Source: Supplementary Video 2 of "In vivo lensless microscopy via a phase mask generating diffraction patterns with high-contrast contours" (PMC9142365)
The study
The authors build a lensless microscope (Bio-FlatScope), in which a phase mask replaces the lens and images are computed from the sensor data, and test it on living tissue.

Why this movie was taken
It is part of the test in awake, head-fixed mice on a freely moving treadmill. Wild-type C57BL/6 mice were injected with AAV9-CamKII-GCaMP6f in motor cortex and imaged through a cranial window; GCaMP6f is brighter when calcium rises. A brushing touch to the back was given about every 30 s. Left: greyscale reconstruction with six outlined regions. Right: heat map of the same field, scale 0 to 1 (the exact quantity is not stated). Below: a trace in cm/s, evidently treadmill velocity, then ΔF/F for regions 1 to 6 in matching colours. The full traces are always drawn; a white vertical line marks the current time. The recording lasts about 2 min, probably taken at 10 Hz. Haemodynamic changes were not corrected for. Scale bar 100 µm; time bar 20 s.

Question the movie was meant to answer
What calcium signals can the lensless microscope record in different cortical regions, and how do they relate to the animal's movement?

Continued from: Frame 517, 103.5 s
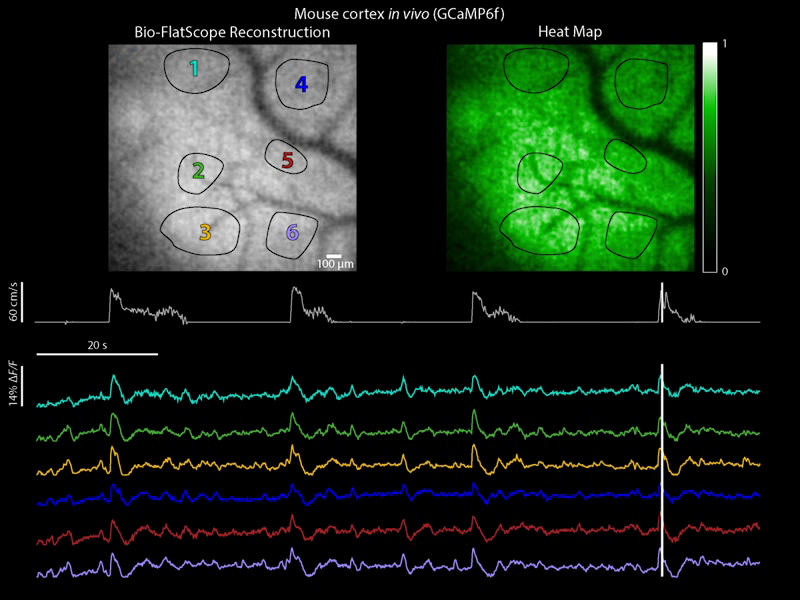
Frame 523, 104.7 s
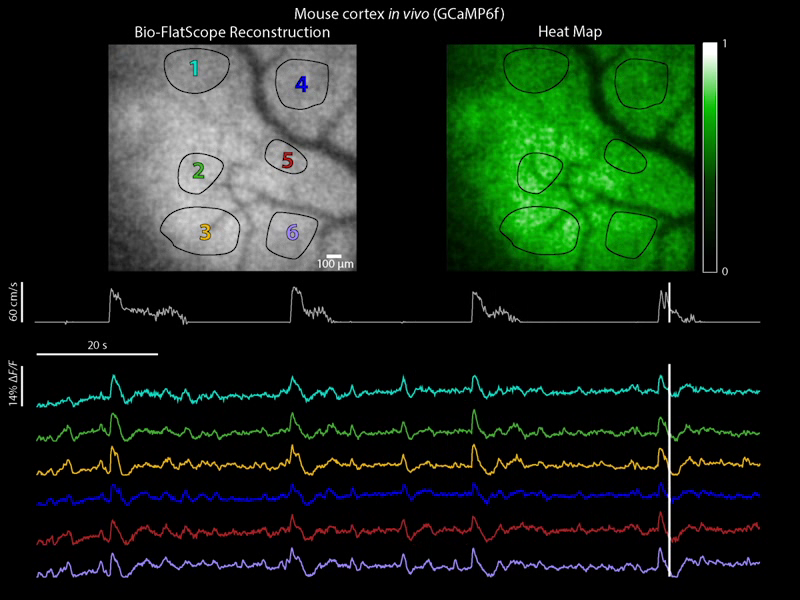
The motor cortex is rapidly losing its fourth shared calcium response even though the mouse has just made a second speed burst. The heat map dims stepwise by 104.1 s and again by 104.7 s, most clearly in 2, 3, 6 and the tissue between 2 and 5. All six ΔF/F traces fall steeply, and those of 3 and 6 are heading for a flat trough just ahead. Speed dropped and rebounded within this interval, so the decay does not simply follow slowing. Probably the synchronous pyramidal burst has ended and calcium is being cleared; renewed acceleration, without a fresh touch marker, does not restart it, though adaptation or a growing blood-volume signal could mask a small second response.

The branch between regions 3 and 6 now darkens relative to its surroundings, from about 8% to nearly 12% below, just as the tissue dims, so brighter tissue cannot be the reason. About 2 s after onset, and with the larger vessels unchanged, this fits an arteriole dilating better than a focus shift.

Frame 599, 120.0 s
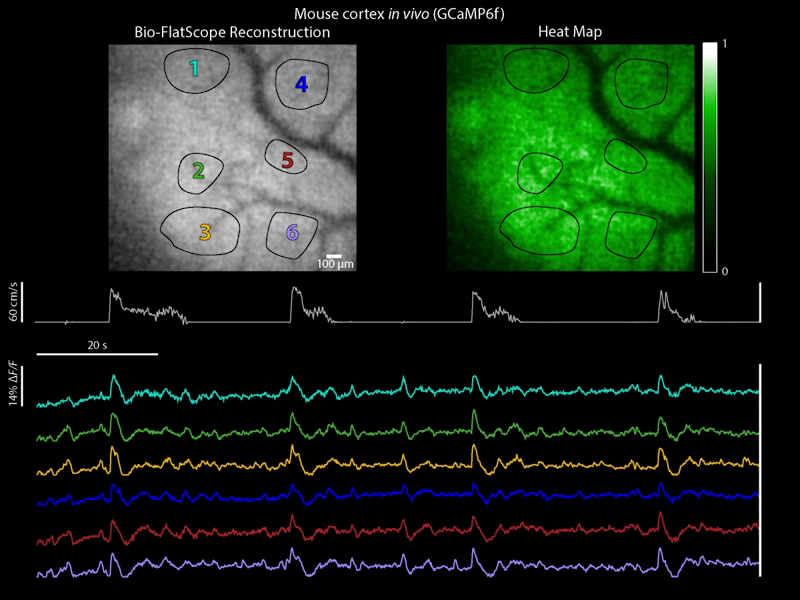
The motor cortex has completed its fourth post-onset dip and returned to quiet rest, ending the movie with small fluctuations. ΔF/F reaches its trough near 105–106 s and is back at its pre-run level by about 106.4–106.8 s, some 4 s after onset, while the mouse is still stepping slowly. A fourth recovery before the stop confirms that the dip does not wait for the mouse to stop. Small shared rises peak near 107.5 and 110 s, on either side of the wheel's main halt near 109 s, so this run adds little to the braking idea.

At rest, region 3 steps up near 117 s, with a weaker, later counterpart in 5 and 6, probably largely local population activity.

The branch between regions 3 and 6 is darkest near 105 s, with the dip, and close to its resting level by about 107.6 s, before the mouse stops. After all four runs, then, this vessel darkens as ΔF/F dips while larger vessels do not change, probably an arteriole dilating. In other mice, even fluorophores blind to calcium change brightness at running onset because blood absorbs light (PMC12119086). Blood volume is therefore likely to shape the dip here; without haemodynamic correction, its neural share stays unresolved.

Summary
Excitatory neurons in motor cortex admit calcium when they spike, and GCaMP6f reports the pooled rise from each region. At rest the populations showed fluctuations, partly shared and partly local; the larger shared ones, near 5, 52 and 61 s, came with tiny treadmill twitches. Four times, near 12, 42, 72 and 103 s, the mouse bolted from rest and all six regions rose together, peaking within about 0.3–0.8 s of the wheel starting. The touch marker accompanied all four starts. Touch input, motor command and arousal probably combined to synchronise firing. The signal then fell while the mouse was still moving, dipped below its pre-run level about 2–3 s after onset, and recovered some 4–5 s after onset, again during running. As it dipped, one thin vessel branch between regions 3 and 6 darkened relative to its surroundings while larger vessels did not, probably an arteriole dilating. Calcium clearance explains the fall; added blood probably contributes to the dip, and suppressed firing may too. By 120 s the cortex was back at rest.

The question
Partly answered. The microscope records repeatable ΔF/F rises of about 3–7% in all six regions, smallest in 4, and resolves some regional differences. It also appears to resolve a local vascular response. The signals follow the change from rest to running, not speed: all regions rise between 12.0 and 12.8, 72.2 and 73.0, and 103.1 and 103.5 s, then fall during movement at 14.0, 74.2 and 104.7 s. At 29.7 and 89.9 s, small fluctuations continue with the wheel still. The 62.2 s frame follows a shared transient without a run or touch marker. Every run starts with a touch, so their contributions cannot be separated. Without haemodynamic correction, the decreases cannot be assigned to neurons, and the regions pool many cells.

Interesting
1. The dip appears timed from the burst, not from running: it ends before the stop in all four runs and also follows the 61 s event. The branch between 3 and 6 darkens from about 8–9% to 13–14% below its surroundings after each run, and less after 61 s, with its maximum at the dip. That timing matches arterial haemoglobin in other running mice (about 3 s; PMC11931294). I am confident of the timing and the vessel change, and fairly confident that blood contributes; inhibition remains possible. Imaging at a calcium-independent wavelength, or with GFP-only mice, would measure the share.

2. Near 61 s, region 1 reaches about three quarters of its run-onset response, while 2 and 3 reach somewhat under half; near 52 s region 1 also leads, but near 5 s regions 2, 3 and 6 do. Different small movements may recruit different mixtures. Confidence is low, from three events; pupil, whisker and body video over many events would help.

3. The second speed burst in the fourth run, about a second after the first, brings no comparable second calcium peak. Cortex may signal leaving rest more than acceleration, or may be adapted, or blood may mask the response. Confidence is moderate for the observation, low for the cause. Comparing untouched starts, touches without running, and motor-imposed accelerations at varied delays, with haemodynamic correction, would separate these.

